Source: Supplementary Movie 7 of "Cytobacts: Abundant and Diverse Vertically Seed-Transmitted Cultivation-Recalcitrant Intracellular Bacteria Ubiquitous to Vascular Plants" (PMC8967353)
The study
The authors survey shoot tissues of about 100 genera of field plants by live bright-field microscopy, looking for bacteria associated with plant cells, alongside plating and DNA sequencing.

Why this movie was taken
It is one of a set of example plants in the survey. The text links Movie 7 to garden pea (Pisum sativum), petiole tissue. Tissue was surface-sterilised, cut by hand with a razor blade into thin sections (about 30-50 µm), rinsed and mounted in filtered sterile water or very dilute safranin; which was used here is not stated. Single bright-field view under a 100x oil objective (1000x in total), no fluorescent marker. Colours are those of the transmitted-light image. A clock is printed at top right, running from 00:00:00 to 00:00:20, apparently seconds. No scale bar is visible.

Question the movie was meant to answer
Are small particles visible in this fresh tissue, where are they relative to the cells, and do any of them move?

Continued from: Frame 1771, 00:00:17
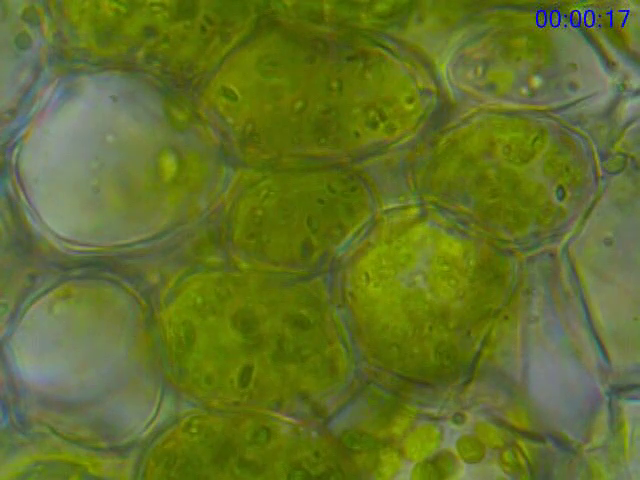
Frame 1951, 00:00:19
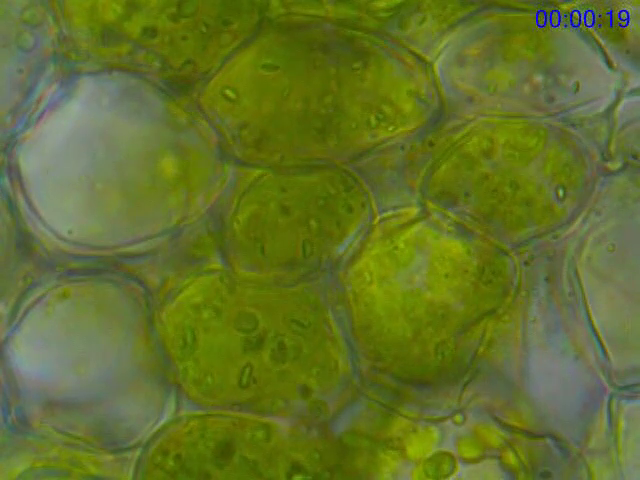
A short elongated body in the small cell across the tissue is tumbling in thin fluid. It swings from oblique to nearly level and then upright within about a second, while its centre stays within about a body length. The focus holds steady for most of this interval, so the turning is real. Brownian rotation of a loose organelle, crystal or non-swimming bacterium would do this. That cell's outline now widens into a smooth wall, so an ordinary cell looks likelier than the shrunken protoplast I suggested.

The upper central pigmented cell also holds loose bodies. A small dark rod near its middle drifts and turns from level to oblique while the spindles and clustered plastid-like bodies around it keep their places.

Between the pigmented cells, small dark dots resolve in the intercellular space and along the clear gap beside the brightest cell. The gap dots lie where they did at 12 s and do not jiggle, so they are probably attached. In plants generally, endophytic bacteria are thought to live mainly in such spaces [PMC4038436], but spilled organelles or grains on a wall above or below could look the same.

The non-green oval in the cell beside the pale ones and the lower pigmented cell's discs and spindles stay put; streaming and directed swimming remain unseen.

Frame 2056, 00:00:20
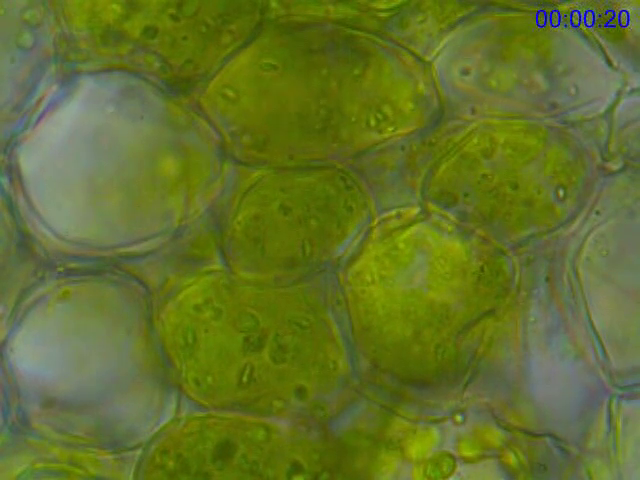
The small cell across the tissue still holds loose bodies turning in thin fluid. The elongated one goes from an upright rod to a small bright-cored ring and then lengthens obliquely, with almost no net travel, as if swinging end-on. At that cell's other end, a dark body sharpens, appears oblique, then becomes a ring while shifting about its own width or less. The focus is nearly steady here, so these turns are probably real, although movement of the bodies in depth could add to them. Brownian rotation would do this to a non-swimming bacterium, a loose organelle or a crystal.

Near the lower corner of the lower central pigmented cell, a dark body also changes from round to oblique and back to upright almost in place, so it too is probably loose. Its position makes it a candidate for the displaced green lens.

In or over the pale cell below the small one, two specks drift about one or two of their own widths in roughly the same direction while the nearby wall holds still. Slight flow is possible, but so is chance diffusion.

The pigmented cells otherwise keep their organelles in place, including the bright-cored oval. The movie ends with some particles free and most held, but no streaming or directed swimming seen. Bacteria therefore remain possible but unidentified.

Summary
This is petiole ground tissue, probably pea: thin-walled parenchyma cells, some rich in plastids and others nearly clear, separated by intercellular spaces. Normally a vacuole presses a thin, organelle-bearing cytoplasm against the wall. Lens-shaped chloroplasts at cell edges (5-7 s) and along walls (15-17 s) fit this, but do not prove the cells were intact.

Focus was almost steady at 0-3 s and 18-20 s, and it crossed several depths twice. Between those crossings many grains appeared or became rings in place. Comparing the same plane at different times separates movement from focus. Chloroplasts, spindles and most bodies in pigmented cells lie in the same places at 0 and 10 s and at 12 and 18 s.

Loose bodies turn or wander as Brownian motion in thin fluid would cause, and not only in pale cells. They include specks in the large pale cell (14-17 s), bodies in the small pale cell (0-3 and 18-20 s), dark dots in the upper central pigmented cell (0-3 and 18-19 s), and a green lens that tumbles in the lower central pigmented cell (0-3 s). By 10 s that lens is missing from its place and a dark body of similar size lies about three body lengths away; it is probably the same one, though not tracked continuously. No streaming or sustained directed run was seen.

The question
Partly answered. Small particles are clearly visible (0, 10 and 20 s). Most appear over pigmented cells and hold their places; others lie over pale cells, and some dots lie in or over intercellular spaces. Dots in the gap beside the brightest cell are in the same places at 12 and 18 s, so they are probably attached. Some particles in pale cells and in two pigmented cells do move, typically about 1 µm in a second if chloroplasts are about 5 µm long. This fits diffusion, perhaps with weak flow, and swimming is not shown. One focal plane at a time cannot firmly place every particle inside a cell. In banana, particles with similar Brownian-like motion took up vital stains and were read as bacteria [PMC4038436]. Such motion alone cannot tell bacteria from small plastids, mitochondria, vesicles or starch, so this movie does not show that bacteria are present.

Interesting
1. Freedom differs between cells. The small pale cell's contents rearrange almost completely within ten seconds, the upper central pigmented cell mixes wandering dots with fixed plastids, and the other pigmented cells barely change. Pale lumens may be watery vacuole or opened cells, with cytoplasm restraining organelles elsewhere. The contrast is fairly secure, its cause uncertain. Particle tracking at fixed focus with a viability dye and a vacuole stain would test it.

2. Streaming is absent throughout, even where chloroplasts look intact. In tobacco-relative leaf cells organelles stream at about 0.6-1.5 µm per second [PMC4591342], which would carry them several micrometres in the six or ten seconds between matched planes, yet most bodies here keep their places. Cutting may have stopped streaming, or these cells may have had little. Longer fixed-focus recordings of cut and intact petioles, with an actin inhibitor as a control, would separate these.

3. The small cell across the tissue contains bright refractile bodies beside plastids (14 and 17 s), and loose bodies turn in the same region (0-3 and 18-20 s). They could be starch, crystals, vesicles or bacteria; different depths may mean different cells. Identity confidence is low. Iodine, polarised light and bacterial FISH with optical sectioning would distinguish them.

